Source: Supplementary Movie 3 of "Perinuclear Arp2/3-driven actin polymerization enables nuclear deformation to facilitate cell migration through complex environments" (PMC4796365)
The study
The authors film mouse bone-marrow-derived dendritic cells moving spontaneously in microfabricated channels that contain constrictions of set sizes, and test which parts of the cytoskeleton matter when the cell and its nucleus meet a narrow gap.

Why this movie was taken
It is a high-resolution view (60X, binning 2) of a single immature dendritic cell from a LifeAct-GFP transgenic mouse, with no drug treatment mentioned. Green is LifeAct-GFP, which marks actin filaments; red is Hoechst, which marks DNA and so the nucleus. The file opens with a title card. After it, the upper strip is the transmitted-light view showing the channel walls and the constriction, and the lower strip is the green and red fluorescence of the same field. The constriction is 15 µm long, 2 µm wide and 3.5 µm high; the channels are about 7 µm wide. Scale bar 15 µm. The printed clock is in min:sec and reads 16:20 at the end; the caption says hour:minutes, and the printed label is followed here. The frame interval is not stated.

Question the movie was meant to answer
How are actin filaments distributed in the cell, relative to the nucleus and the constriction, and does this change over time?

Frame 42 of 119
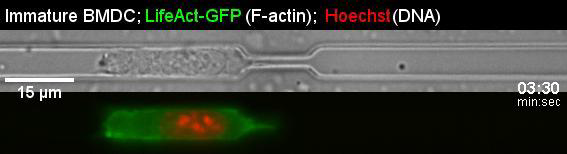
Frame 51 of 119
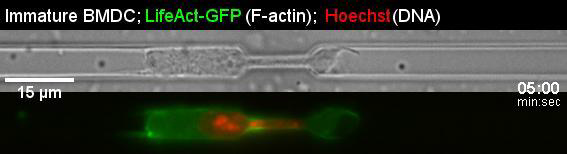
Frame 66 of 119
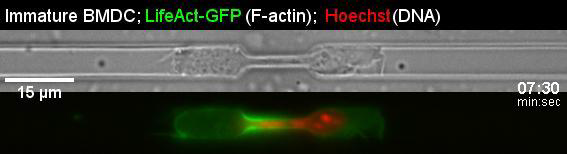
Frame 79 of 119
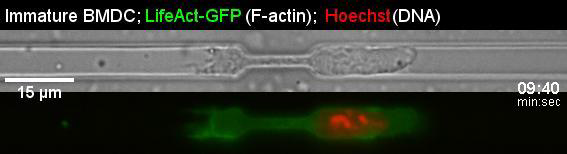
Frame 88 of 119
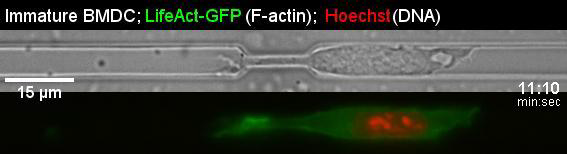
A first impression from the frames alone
The actin lining outlasts the nucleus and clears from entrance to exit. The frames show LifeAct lining the funnel mouth by 07:30-08:20, while the nuclear tail already lies deeper in the gap. After the tail jumps out, the lining stays (09:00), brightest in the exit half with the entrance already cleared, then becomes diffuse by 09:30-09:40. The background does not explain this lag or its direction. Inference: the lining may be a slowly disassembling trace of nuclear contact, a sleeve that moves forward after the nucleus, or a structure pushing from behind. These imply different mechanics: squeezing, following or propelling.

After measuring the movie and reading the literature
Actin sleeve follows the nuclear tail out
In one immune cell filmed every 10 seconds, when the nucleus sprang out of a narrow gap the bright actin zone around its tail moved forward through the gap over about 40 seconds and then disappeared, rather than only fading where it stood.

What would settle the cause, photobleaching or photoactivating the lining, was not done, and only one exit was filmed at 10 s. In Movie 9, at 2-min frames, direction is mixed. The claim below is therefore about one cell.

A dendritic cell's nucleus is drawn into a thin tail in a 2 µm gap, with a bright actin sleeve along both walls. The first reader proposed that the sleeve outlasts the nucleus and clears from entrance to exit. The clearing is real in this cell; the early lag is not. Until 08:30 the sleeve's rear sits at the funnel mouth, but dim Hoechst also reaches it. This is not bleed-through, because equally bright actin gives almost no red after the tail leaves.

From 08:40 the tail springs forward. Over 40 s the sleeve's peak, front and rear all move to the exit. Exit-half signal doubles while the entrance empties. A shifted copy of the previous profile fits 4-11 times better than one erased from behind, and the forward shift survives 12 analysis settings. Total signal barely drops for two frames and is gone by 09:40. The delay behind the nuclear rear is soft: 9-17 s at sensitive Hoechst thresholds, up to 50 s at insensitive ones, and colour-acquisition offset could explain much of the short values.

Seen: a bright zone moves. Inferred: a sleeve coupled to the recoiling tail and refilling cytoplasm, then dismantled. Nucleus and rear cytoplasm do speed up then, but flow in the gap was untrackable. An Arp2/3 assembly zone travelling with the tail would look the same. A pushing piston is less likely.

Against generality: of 7 measured Movie 9 control passages, 5 keep a bright lining with over nine-tenths of the DNA past, but at the first such frame only 2 of 7 are exit-bright, 3 are entrance-bright and 2 flat or absent; one lining stays for three successive 2-min frames. The paper's non-passing cells also build gap actin before nuclear entry.

The paper says enrichment is restricted to nuclear deformation, but Supplementary Fig. 6 shows lining with the nucleus nearly out and plots decay across exit. Fig. 6 shows actin around confined beads dropping at exit. Supplementary Figs 7-9 show no sweep. The nearest paper is the source itself; of the others opened, PMC12307229 describes actin in front of the nucleus. What remains new is a forward displacement of a known structure, in one cell.

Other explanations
1. In-place disassembly only. For: signal falls after f74; Movie 9 linings can stay for minutes. Against, in this cell: exit-half rise and poor fit. 5% here; open for other cells.
2. Travelling zone of Arp2/3 assembly around the thin tail. For: at the most sensitive red thresholds the peak stays near the tip; actin is denser where DNA is thinner (Fig. 3g); Arp3 lies in the lining (Fig. 4f; Supp. Fig. 9A); actin builds around a confined bead and drops at exit (Fig. 6d). Against: nothing measured. 40%, not separable from transport.
3. Sleeve pushing from behind. For: it overlaps and extends behind the tail. Against: its rear follows the nuclear rear and it weakens during the sweep after f74; no force measured. 10%, may coexist with 1-2.
4. Acquisition offset between colours. Cannot exceed 10 s; could explain most of a 9-17 s rear lag. Lag wholly artefact 30%. It cannot create the green-only sweep (below 5%).
5. Bleaching or display scaling. Signal rises and falls at once in neighbouring positions. Below 2%.
6. Cell-rear actin entering the gap. Rear is at x about 180-184 in f73-77, outside the gap; it does confound late Movie 9 frames.

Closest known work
Nearest: PMC4796365 (source, opened). Same cells, channel and actin network; it plots the lining and its decay across exit. Left as new: the forward displacement of the bright zone during release, in one cell.
PMC12307229 (opened, passages): dendritic cells in 1.2-2.5 µm constrictions build a central actin pool in FRONT of the nucleus that pushes outward. Same confinement-induced actin; differs in position, and passages read do not follow it behind a departing nucleus.
PMC11338266 (opened, passages): cancer-cell nuclei, pulling plus rear pushing forces; no actin sleeve tracked out of a gap in passages read.
Abstract only: PMC10617605 (worm P-cell nuclei, actin and CDC-42), PMC12889812 (zebrafish neutrophil central actin), PMC8253594 (cortical actin flow in confined leader blebs).
Four searches gave no report of the sweep; this is a limited search.

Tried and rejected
Lag before 08:30: rejected. Bleed-through: rejected. In-place erosion: poor fit. A fixed lag value: abandoned, it varies from 9 to 50 s with red threshold. Gap flow from transmitted light: returned zero shift because static walls dominate, uninformative.
Direction in Movie 9, entrance-middle-exit at the first frame with at least 0.91 of DNA past: row 1R 1.15, 1.60, 1.87 and row 3L 1.85, 2.45, 2.49 (exit-bright); row 1L 1.38, 1.22, 0.88, row 2L 2.29, 2.26, 1.73 and row 5L 2.57, 2.16, 1.11 (entrance-bright); row 3R 2.87, 2.89, 2.58 (flat); row 4R 0.76, 0.74, 0.84 (no lining). Row 2L later becomes exit-bright (0.76, 1.47, 2.39). Row 5L is non-monotonic in time. So direction is mixed and does not support generality; frames are too sparse to refute it. Movie 4 and Movie 5 were too sparse; Movie 10 controls and Movie 11 (myosin) were only viewed.

